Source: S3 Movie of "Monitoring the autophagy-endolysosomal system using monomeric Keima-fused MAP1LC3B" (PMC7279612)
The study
The authors made transgenic mice expressing LC3B, a protein found on autophagosome membranes, fused to mKeima, an acid-stable fluorescent protein whose excitation depends on pH. They test whether this fusion can report on the autophagy-endolysosomal system in the mice and in mouse embryonic fibroblasts (MEFs) cultured from them.

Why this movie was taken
It belongs to the live-cell imaging of mKeima-LC3B MEFs in different media. Here the cells are in nutrient-rich medium (DMEM); the caption mentions no medium change, while a companion movie switches between DMEM and starvation medium (EBSS). Single panel, laser scanning confocal, merge of two mKeima signals: green = excitation at 458 nm (neutral pH), red = excitation at 561 nm (acidic pH); overlap looks yellow. Z-stack of 2, one image every 4 s, 75 frames; the printed clock runs from 0 to 4 min 54.857 s. Scale bar 20 µm.

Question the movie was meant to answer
In nutrient-rich medium, how are the neutral and acidic mKeima-LC3B signals distributed in the cells, and do their intensity, balance or position change over about five minutes?

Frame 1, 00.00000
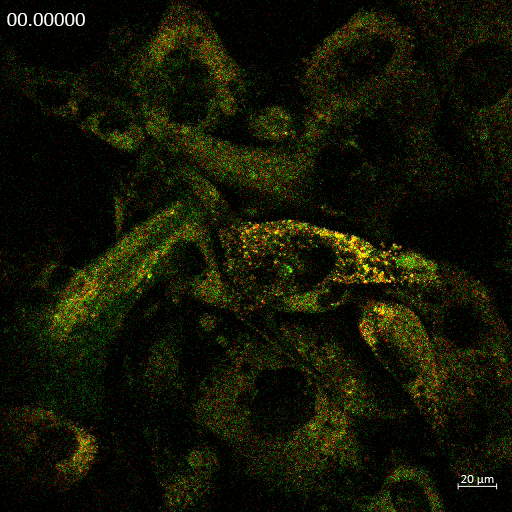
These fibroblasts are probably running basal autophagy, with much of their mKeima-LC3B still diffuse in the cytoplasm and one cell carrying a far larger vesicle load. LC3B normally sits in the cytosol until it is conjugated to lipid on a growing autophagosome. Copies on the inner membrane are carried into endolysosomes, where V-ATPase acidifies the lumen. mKeima then shifts its preferred excitation from 458 to 561 nm, and because it withstands acid and proteases, delivered reporter can build up. With amino acids and serum factors available, mTORC1 is expected to hold autophagosome formation low, so this movie tests how steady the reporter is without starvation.

Most cells show dim, grainy cytoplasmic signal around darker nuclei, consistent with mainly unlipidated LC3B, though a few neighbours also hold a brighter, grainy concentration at one side of the nucleus. The central cell is packed with puncta, densest beside its nucleus and toward its tapered end. These carry both signals in similar proportion, slightly more acid-weighted than the diffuse cytoplasm of most neighbours; the isolated strongly acid-weighted specks in this single image are noise. Only a small cluster near the nucleus is clearly neutral-weighted, perhaps vesicles not yet acidified. The double signal may reflect intermediate pH, mixed or unresolved neighbouring compartments, or mKeima's two excitation peaks, which both respond around its pKa of 6.5 (PMC6936337); autofluorescent lysosomal material is also possible. In a companion movie of these cells in the same medium, double-signal puncta largely coincide with LysoTracker, which favours endolysosomes. One frame cannot reveal flux.

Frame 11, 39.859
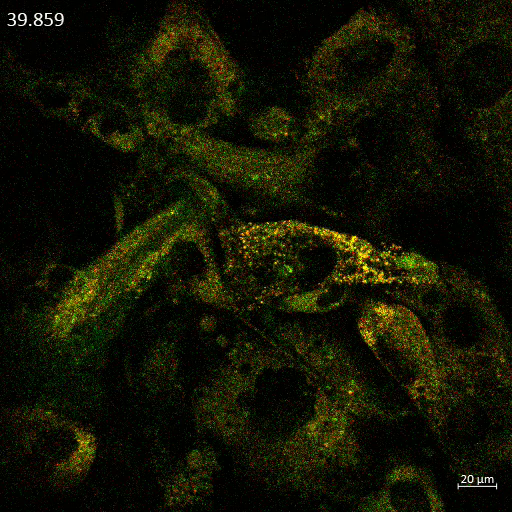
The autophagy-endolysosomal system holds steady over these 40 s, with no visible wave of autophagosome formation or acidification. The vesicle-rich fibroblast keeps its dense double-signal puncta between the nucleus and the tapered end, while its neighbours keep their dimmer diffuse mKeima-LC3B and their grainy concentrations beside the nucleus. Within the dense region the fine pattern of puncta changes slightly, perhaps through short-range vesicle jostling, but noise and crowding prevent identifying fusion.

The neutral-weighted cluster beside the nucleus persists, so it is a real structure rather than a noise spot. It could be autophagosomes not yet acidified or aggregated LC3B fusion protein; its persistence does not separate these. The smoother neutral-weighted patch at the tapered end also remains, probably cytosolic reporter there or in an overlapping cell. In starved HEK293 cells a phagophore was still open almost five minutes after its initiation site appeared (PMC9562894), so this stability suggests no abrupt shift, but slow basal turnover could continue unseen.

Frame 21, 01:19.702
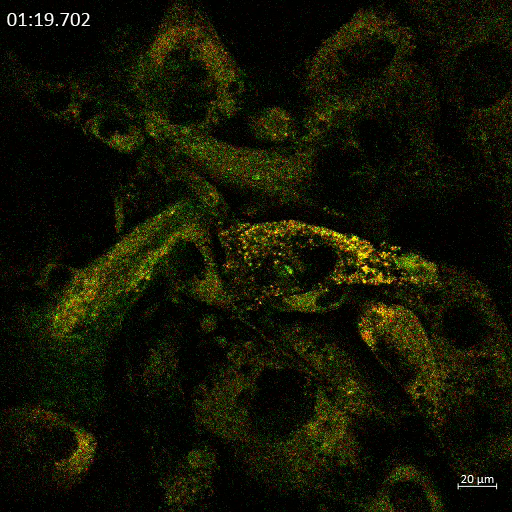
The mKeima-LC3B system remains near steady state through 80 s, with no shift in the balance of neutral and acidic signal confined to any one cell or compartment. The vesicle-rich fibroblast keeps its crowded double-signal compartments beside the nucleus and its neutral-weighted cluster. Individual puncta shift slightly, but the dense region neither disperses nor gathers further, so vesicle transport there is short-range or balanced.

The oval cell below the tapered end holds a persistent acid-weighted, grainy region at one end, probably a group of endolysosomes, and a lone double-signal punctum in the broad cell below stays in place. A neutral-weighted spot in the elongated cell above has instead crept about 1.5 µm along that cell's long axis since the start, while the cytoplasm around it has moved much less. That suggests slow transport or a local cytoplasmic flow. It stays neutral-weighted as it moves, so it may be an unacidified vesicle, though a carried aggregate remains possible. Constant signal could mean little turnover or matched delivery and degradation; this movie cannot separate them without a lysosomal block.

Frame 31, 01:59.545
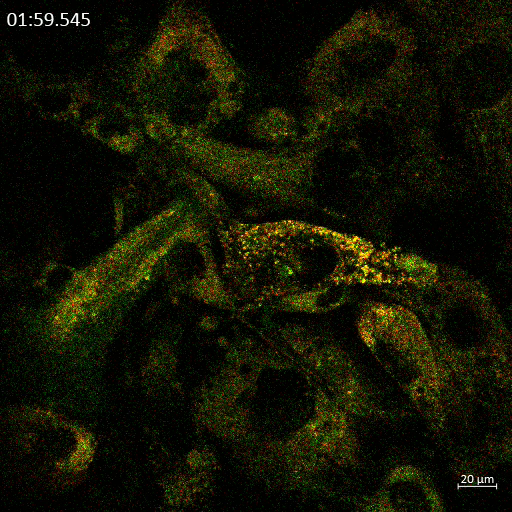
The fibroblasts still hold their mKeima-LC3B distribution at two minutes, so nutrient-rich conditions have produced no visible burst of autophagosome formation or acidification. In the vesicle-rich cell, double-signal compartments remain crowded between the nucleus and the tapered end, and their fine arrangement changes gradually without overall gathering or dispersal, as expected if most vesicles are tethered or make short, balanced excursions. A thin row of puncta also runs on along the cell's lower margin, beneath the neutral-weighted patch. Puncta there rearrange faster than in the dense region, and one bright punctum has crept about 1 µm toward the nucleus in this interval. The neutral-weighted cluster beside the nucleus keeps its brightness and does not become acid-weighted, so small changes in its outline are not signs of maturation.

The oval neighbour retains its acid-weighted end, and the broad cell its lone punctum. Both cells also contain small, round, reporter-poor spaces, about 4 to 6 µm across, that persist in their cytoplasm. These are probably vacuoles, large endosomes or lipid droplets that exclude cytosolic LC3B. Their identity needs another marker.

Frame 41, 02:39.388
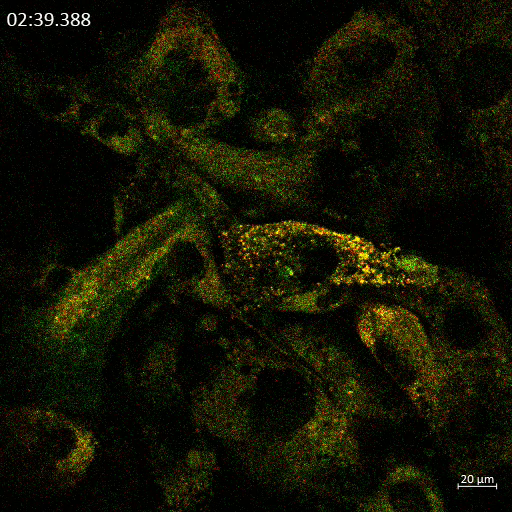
The vesicle-rich fibroblast keeps its endolysosomal population through this interval, and no single cell changes its mKeima-LC3B balance on its own. Every cell has, however, become slightly more acid-weighted since the start, by about 4 to 8 percent, partly because the neutral signal has dimmed. Diffuse cytoplasm and puncta share this drift, so it cannot be delivery into endolysosomes; photobleaching, a small focus change or a slight field-wide pH change are likelier. Any basal autophagosome delivery is therefore too slow, too sparse or too well balanced by degradation to show here.

The double-signal puncta still fill the cytoplasm around the nucleus. Few lie within the smoother neutral-weighted patch near the tapered end, but a row of them continues beneath it along the cell's lower margin. The patch is therefore not a barrier across the whole cell end; it may be a vesicle-poor pocket of cytosol or an overlapping cell. A few puncta at the upper margin beside it rearrange locally without lasting brightening. The perinuclear cluster keeps its neutral weighting; after 160 s, rapid acidification of the whole cluster is unlikely, though slow-maturing autophagosomes and LC3B aggregates both remain possible.

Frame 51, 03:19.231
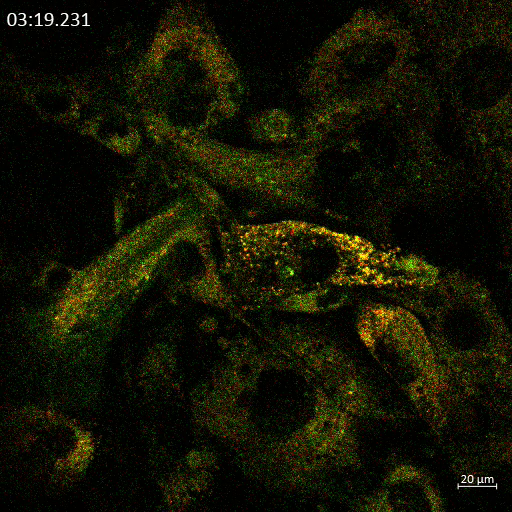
The fibroblasts still keep autophagosome delivery and acidification in apparent balance: after 200 s in rich medium, no cell shows a change in its mKeima-LC3B load that its neighbours do not share. The puncta in the vesicle-rich cell remain slightly more acid-weighted than at the start, but so do the other cells and their diffuse cytoplasm, and the shift has hardly grown in this interval. It therefore does not show endolysosomes acidifying one by one. The puncta at the upper margin have rearranged and become a little less prominent, without moving into the neutral-weighted patch, which fits short-range vesicle movement or changing focus rather than outward transport or new autophagosome formation.

The perinuclear neutral-weighted cluster and the oval neighbour's acid-weighted end persist. A long, thin process crossing the broad cell also stays in place, with steady reporter along it, probably a fine extension of a neighbouring fibroblast. Its steadiness shows that focus and cell position have changed too little to hide a large redistribution of vesicles.

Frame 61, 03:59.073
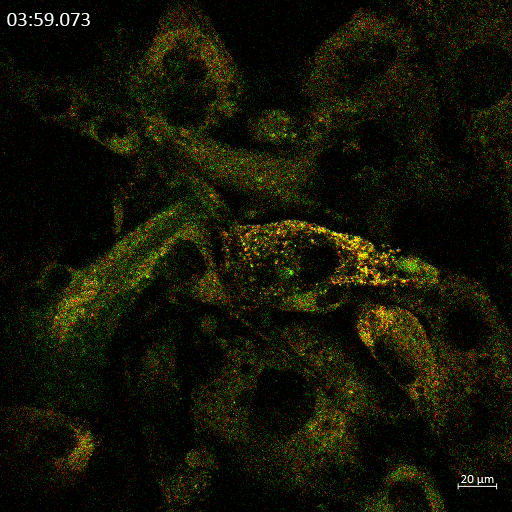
The vesicle-rich fibroblast now moves a bright double-signal compartment toward its nucleus, although the fibroblasts' overall mKeima-LC3B balance stays near steady as they approach four minutes in rich medium. A punctum, or a tight group, on the lower margin beneath the neutral-weighted patch had been creeping slowly. From about 03:43 it runs inward along the margin, covering about 3 µm by 03:59, at roughly 0.2 µm/s. The patch does not travel with it, so the whole cell end is not retracting. The directed, sustained path suggests transport along a microtubule, probably by dynein, which carries lysosomes toward the cell centre in other cells (PMC9452499), but neither is labelled here. The punctum keeps both signals as it moves.

The other crowded compartments rearrange locally. They stay as slightly acid-weighted as in the previous interval, in step with the rest of the field. The perinuclear cluster still shows a bright spot at the nuclear side of a rounded haze about 7 µm wide, without becoming acid-weighted. Its persistence makes a stalled or slow-maturing group, or aggregated LC3B, somewhat more likely than autophagosomes about to acidify together.

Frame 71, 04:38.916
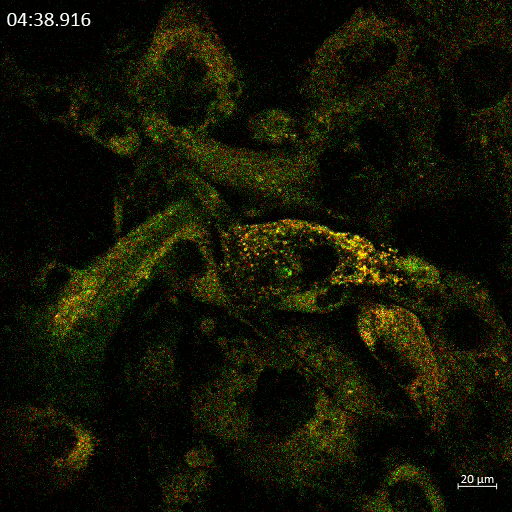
The vesicle-rich fibroblast keeps drawing part of its endolysosomal population inward. The bright double-signal punctum on the lower margin moves a further 3.5 µm toward the nucleus, more slowly than at first, and reaches the edge of the dense region by about 04:35. The puncta in the lower part of that region have also moved roughly 1 µm the same way, leaving a reporter-poor gap below the near edge of the neutral-weighted patch. This resembles lysosome gathering toward the cell centre, but it involves one margin of one cell. The rest of its population shows no matching inward shift, so it is ordinary local traffic rather than a response of the culture.

The overall level and pH balance of mKeima-LC3B stay nearly steady, as expected if amino acids and serum keep autophagy at a low basal rate. The perinuclear cluster remains neutral-weighted. Its position could match the pericentriolar region, where vesicles and protein aggregates gather in other cells, but no marker here confirms that. The oval neighbour's acid-weighted end and the broad cell's lone punctum also last. Differences between cells therefore greatly exceed any change within a cell, though this baseline is not a measure of flux.

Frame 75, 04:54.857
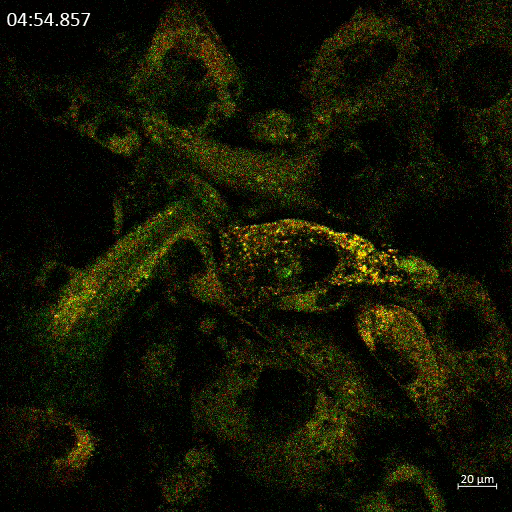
The fibroblasts end almost five minutes in rich medium with their mKeima-LC3B level and pH balance much as they began, and these last 16 s bring no new acidification or dispersal. In the vesicle-rich cell, double-signal puncta still crowd between the nucleus and the neutral-weighted patch. The punctum that ran inward along the lower margin now lies against the dense region and cannot be told apart from its neighbours, so fusion cannot be judged. The perinuclear cluster stays neutral-weighted to the end, and the oval neighbour keeps its acid-weighted end.

The stability probably combines low basal autophagosome formation with a reporter that survives in acidic compartments, so a few deliveries would barely change an existing pool. Five minutes is also short: in starved HEK293 cells a phagophore was still open almost five minutes after its initiation site appeared (PMC9562894). The companion movie shows what a real response looks like, because changing to starvation medium raises the acid-to-neutral ratio by about a third within some 20 s, in diffuse cytoplasm as well as puncta. Nothing comparable happens here. The movie therefore supports a steady distribution with strong cell-to-cell differences, but it neither measures flux nor shows that autophagy is inactive.

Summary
MKeima-LC3B starts in the cytosol, is lipidated onto growing autophagosomes and is partly carried into endolysosomes. There, acid shifts its excitation from 458 to 561 nm, and its acid stability lets delivered reporter accumulate. At 0 s most fibroblasts hold dim, largely diffuse reporter around darker nuclei, while one is packed with puncta carrying both signals. This pattern persists at 01:19, 02:39 and 03:59 and to the end at 04:54. All cells, cytoplasm included, become 4 to 8 percent more acid-weighted by about 03:00 and partly return in most, probably through bleaching, focus or a slight field-wide pH change rather than delivery. A neutral-weighted cluster beside the nucleus never becomes acid-weighted, and an oval neighbour keeps its acid-weighted end. Most puncta rearrange only locally, but from about 03:43 to 04:35 one bright punctum runs about 6.5 µm along the cell's lower margin toward the nucleus. A neutral-weighted spot in the elongated neighbour creeps about 3.5 µm over the whole movie. Nutrients probably keep mTORC1 active and autophagosome formation low, so few deliveries alter the existing pool. Balanced delivery and degradation would look the same.

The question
The movie largely answers this. Diffuse cytoplasm is neutral-weighted or mixed. Puncta carry both signals, slightly more acid-weighted, and concentrate in one cell and beside the nucleus in a few others. Intensity and balance change by less than about 10 percent in the cells, and the change in balance is shared by them, so no compartment acidifies on its own. In the companion movie, the change to starvation medium raises the acid-to-neutral ratio by about a third within some 20 s across the whole field, so a response of that kind would have been obvious. Position is mostly steady, with slow drift of about 1 µm in some cells and the two longer movements above. Overlap does not prove intermediate pH, since mKeima's excitation peaks overlap and compartments are unresolved. In another companion movie, double-signal puncta largely coincide with LysoTracker, so many are probably acidic endolysosomes. Steady signal does not measure flux.

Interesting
1. One fibroblast carries far more puncta than its neighbours throughout. It may have higher reporter expression, slowed lysosomal clearance, senescence or autofluorescent material. The difference is certain, its cause is not. Wild-type MEFs, LAMP1 and senescence staining, and bafilomycin A1 with LC3 immunoblots of the culture would help.

2. That cell's neutral-weighted perinuclear cluster, a bright spot in a haze about 7 µm wide, persists for almost five minutes without acidifying. It could be stalled autophagosomes, reporter at the pericentriolar region or LC3B aggregates; unlipidated LC3 can gather on p62 aggregates in other cells (PMC6625982). A lipidation-defective LC3B G120A fusion, p62 and pericentrin staining, and correlative electron microscopy would separate these.

3. A double-signal punctum runs toward the nucleus at about 0.1 to 0.2 µm/s while the nearby neutral-weighted patch does not follow. The movement is certain. Dynein-driven transport is a likely cause, since dynein carries lysosomes inward in other cells (PMC9452499), but local cytoplasmic flow is possible. Microtubule labelling, nocodazole and dynein inhibition would test it.

4. Small round reporter-poor spaces, about 4 to 6 µm across, lie in the broad cell and the oval cell's narrow end from start to finish, without growing. They may be vacuoles, swollen endosomes or lipid droplets. Dextran uptake and a lipid-droplet dye would identify them.

